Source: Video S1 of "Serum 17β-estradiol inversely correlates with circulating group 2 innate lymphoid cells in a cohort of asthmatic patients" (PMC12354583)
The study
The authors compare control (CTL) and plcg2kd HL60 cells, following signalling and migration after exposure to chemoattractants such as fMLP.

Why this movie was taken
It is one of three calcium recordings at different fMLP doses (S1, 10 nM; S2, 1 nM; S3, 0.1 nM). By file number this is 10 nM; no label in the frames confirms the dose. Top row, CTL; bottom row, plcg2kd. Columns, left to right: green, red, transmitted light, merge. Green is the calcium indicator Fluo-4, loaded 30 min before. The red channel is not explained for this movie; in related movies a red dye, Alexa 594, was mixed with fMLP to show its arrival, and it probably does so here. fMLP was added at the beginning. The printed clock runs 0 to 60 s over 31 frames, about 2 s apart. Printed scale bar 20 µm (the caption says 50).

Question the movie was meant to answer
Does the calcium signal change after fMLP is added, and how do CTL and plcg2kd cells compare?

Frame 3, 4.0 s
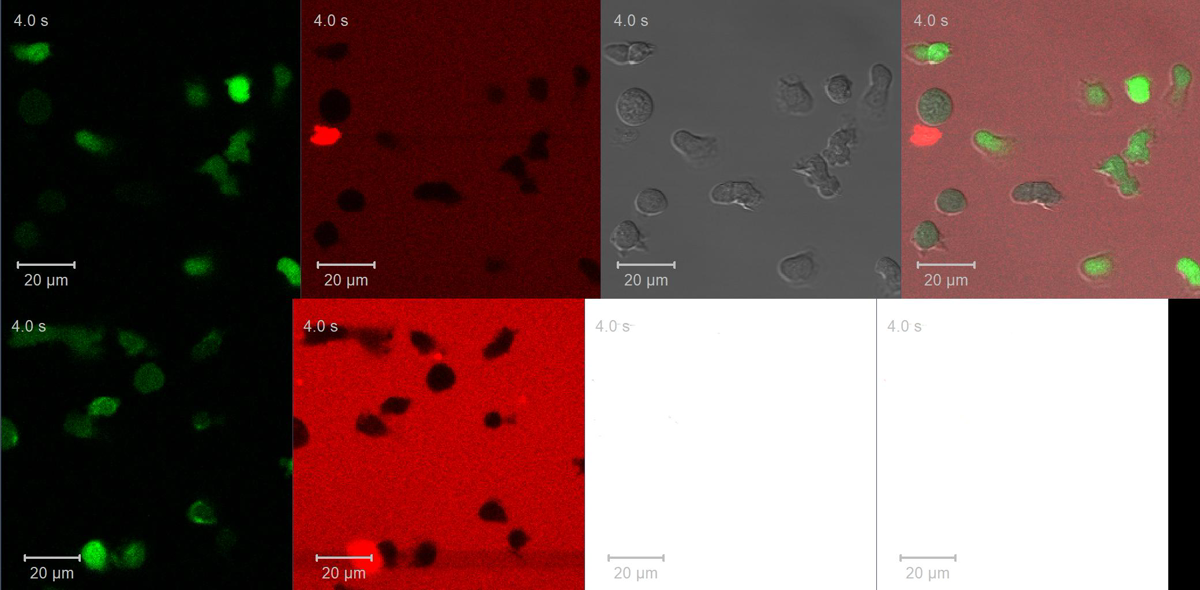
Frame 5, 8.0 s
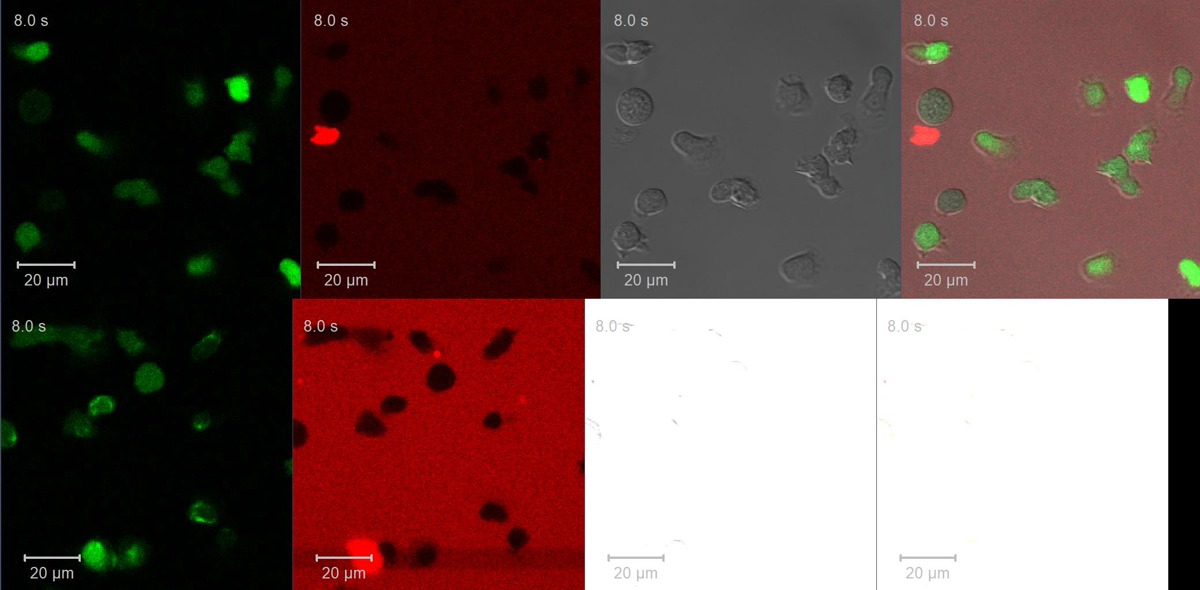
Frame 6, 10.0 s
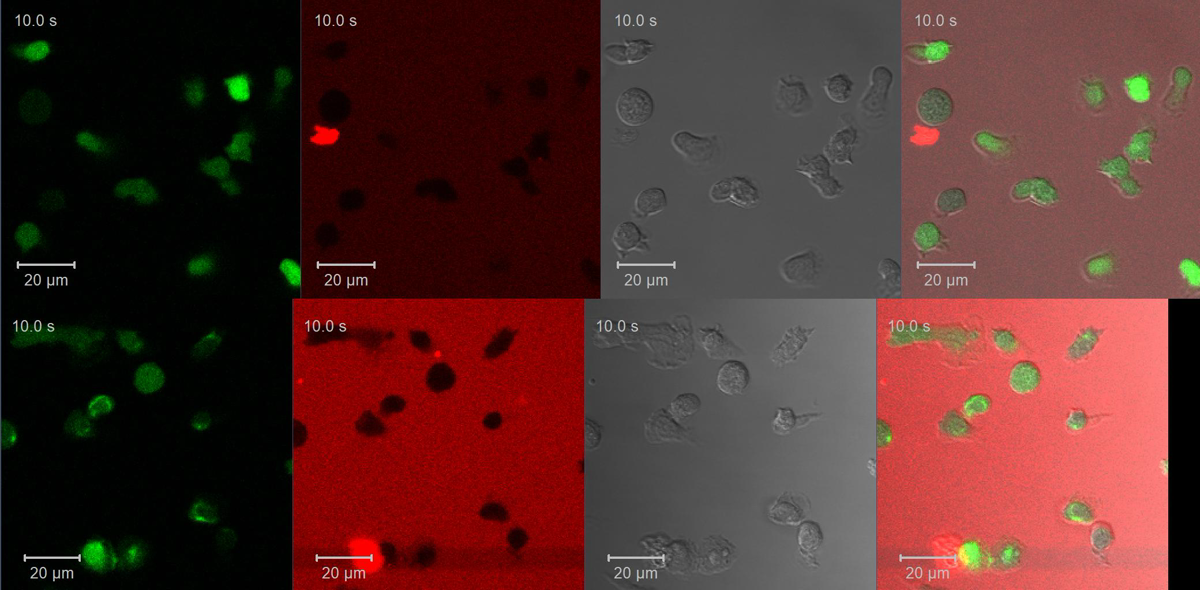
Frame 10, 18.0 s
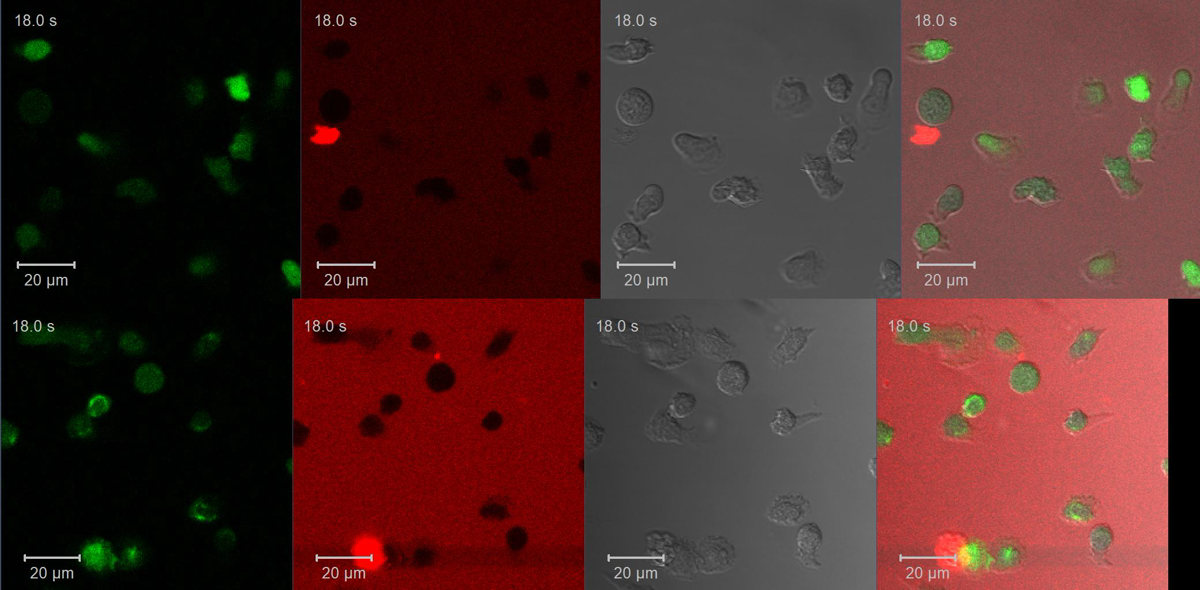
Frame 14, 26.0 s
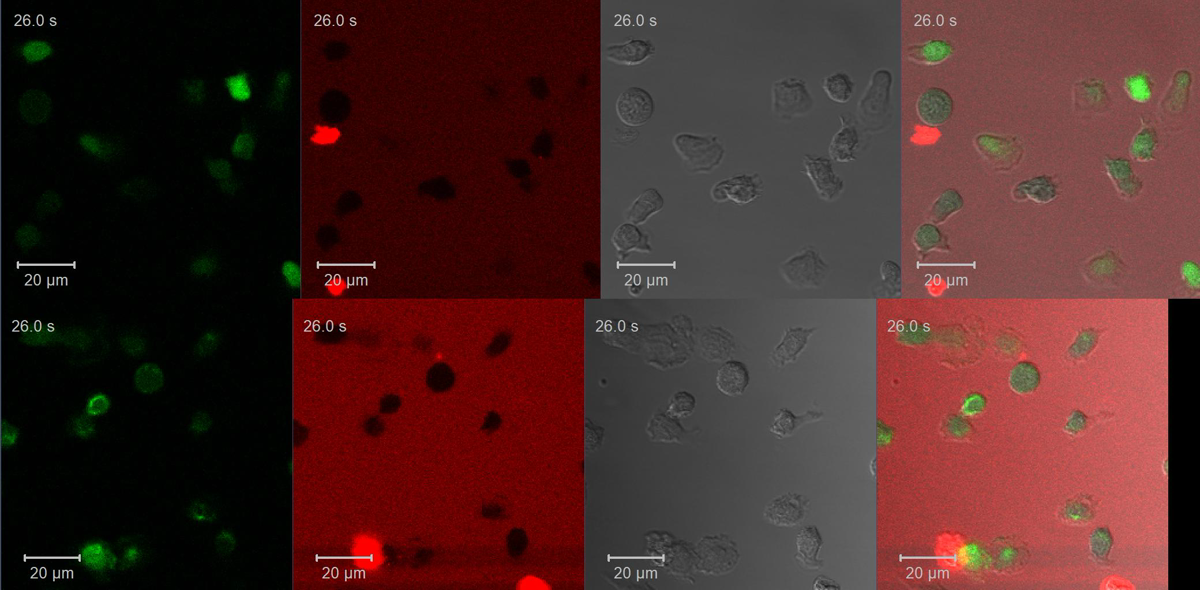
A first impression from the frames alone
A CTL cell polarizes after fMLP without a detectable Fluo-4 rise. Seen: tracer surrounds this cell from frame 2. Its Fluo-4 signal stays near baseline while most neighbours brighten, yet it pushes out a lobe by frame 6 and is elongated by frame 10, with a dark silhouette throughout. Known: Gi-coupled receptors can drive PI3K, Rac and actin polarity in parallel with PLC. Inference: the polarity branch may be engaged below the threshold for regenerative IP3-receptor release, so one uniform stimulus could split the two outputs within a single cell. Alternatives: a calcium spike shorter than the 2 s interval, poor dye de-esterification, deformation by the added fluid, or shape change unrelated to fMLP.

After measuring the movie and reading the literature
One cell changes shape without a calcium flash
After the chemical attractant arrives, one of thirteen measured neutrophil-like cells stretches and creeps although its calcium dye shows no clear rise, but the film cannot tell whether the attractant caused the movement or whether calcium truly stayed flat.

The tests that would decide this, a vehicle control, terminal ionomycin, faster sampling and a polarity reporter in the same cell, cannot be run on this film. What remains is a single-cell observation, and it holds: of 13 control cells measured, 11 brighten clearly and two do not, and one of those two elongates and creeps.

Its Fluo-4 signal stays between 10.5 and 13.3 above background from frame 2 to frame 24, while the neighbour goes from 20 to 90. Its DIC aspect ratio rises from 1.18 at frame 2 to 1.88 at frame 10. The other flat cell stays round.

Several measurements weigh against a strong reading. Fluo-4 dips at frame 4 and then climbs 27% to frame 8, as elongation begins, ending 8% above frame 2; a shrinking mask may contribute, but a small signal is possible. The confocal outline lags: its ratio is only 1.19 at frame 10. Better-focused neighbours had higher resting dye signal.

Artefacts explain it poorly. The cell is in focus, responders stay raised at least 10 s, and its motion opposes the drift of a red particle, although that drift was measured late.

Cause and mechanism are untested. Elongated cells exist before fMLP acts, so spontaneous movement is at least as likely as a response. Repetition is thin: in Video2, 7 of 14 usable control cells rise less than 1.6-fold, 3 of those 7 move at least 10 px, but two of the three show modest rises; only 1 of 4 cells flat within 10% moves that far. I withdraw my earlier statement that this is common. A PI3K/Rac threshold split remains a guess.

The supplied article is unrelated; the source is PMC12354650. It shows Ras and actin responses without synchronized calcium in plcg2kd cells at 0.1 nM, in separate assays. Its Figure 1 image was not available; I read the legend. Supplementary Figure S1 plots 11 control traces at 10 nM, all rising. They may be my 11 responders, with flat cells left out, but trace 7 rises earlier than any cell I measured and the legend gives N = 10, so omission is not shown.

Elsewhere, PI3K activation polarizes HL-60 cells and moderate calcium buffering does not stop neutrophil movement, while calcium pulses are also argued to be universal. What is new is one cell, a further case of a known kind.

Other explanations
For the missing calcium rise:
1. Small or local signal below detection (about 20%). For: the 27% climb at frames 4-8; leading-edge pulses reported elsewhere. Against: the cell only returns to near its frame 2 level, and the mask shrinks.
2. Dye that cannot respond (about 15%). For: no ionomycin test. Against: resting brightness is ordinary, though this does not prove a working dye.
3. Spike missed between 2 s samples (about 5%). Against: all 11 responders stay raised at least 10 s.

For the movement:
4. Spontaneous motility (about 50%). For: elongated cells already exist in frame 1 of the movies viewed (by eye, not counted). Against: this cell is nearly round until 6-8 s, then elongates; one cell's timing is weak.
5. Passive deformation by injected fluid (about 10%). For: the flush is at frames 1-2. Against: elongation comes later and persists, and motion (down-left) opposes a red particle's drift (up-right, frames 13-24). That drift was measured late, not during the flush.
6. Focus change (under 5% for frames 3-14). Against: dark silhouette; the evident shift is near frame 24.

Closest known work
Nearest: PMC12354650 (opened, passages read). Same cells and experiment; reports calcium heterogeneity, and Ras and actin responses without synchronized calcium in plcg2kd at 0.1 nM. Left as new: only that one CTL cell at 10 nM shows elongation and no clear calcium rise in the same recording.
PMC2518103 (opened, keyword passages): uniform synthetic PI3K activation polarizes HL-60 neutrophils. Differs: no fMLP; calcium not addressed in passages read.
PMC12689273 (opened, passages): human PMNs in an fMLP gradient made longer tracks with 5 µM BAPTA-AM and shorter with 25 µM. Differs: population data over hours.
PMC8085234 (opened, passages): proposes leading-edge calcium pulses as universal drivers; contrary.
PMC4641950 (opened, passages): review heading says PLC signalling is required for neutrophil chemotaxis; contrary in tone, not a single-cell test.
PMC3241930: tried, not in the open collection. Li et al. 2000 is cited by the source, not opened. Older low-calcium locomotion work is a memory lead; search 26 did not find it.

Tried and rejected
Correction to my first submission: I had called movement without calcium common in Video2 and listed A, D, E, I, L, T. Counts do not support that. A moves 5 px and L 6 px; D, I and L rise 1.33-1.56-fold; T jumps 29 px with a 2.1-fold late rise, probably onto another cell. G and H merge; J jumps at frame 1. T, G, H and J are excluded.

First DIC segmentation cropped the moving cell; target values rejected. The second fails in frames 3, 8, 12-17 and 19-24; not quoted. Red-mask tracking loses the cell after frame 24. Values of 245-248 are clipped. Video3 was not quantified: crowded and dim. In plcg2kd Video1 a round cell brightens, so roundness alone does not prevent a rise.

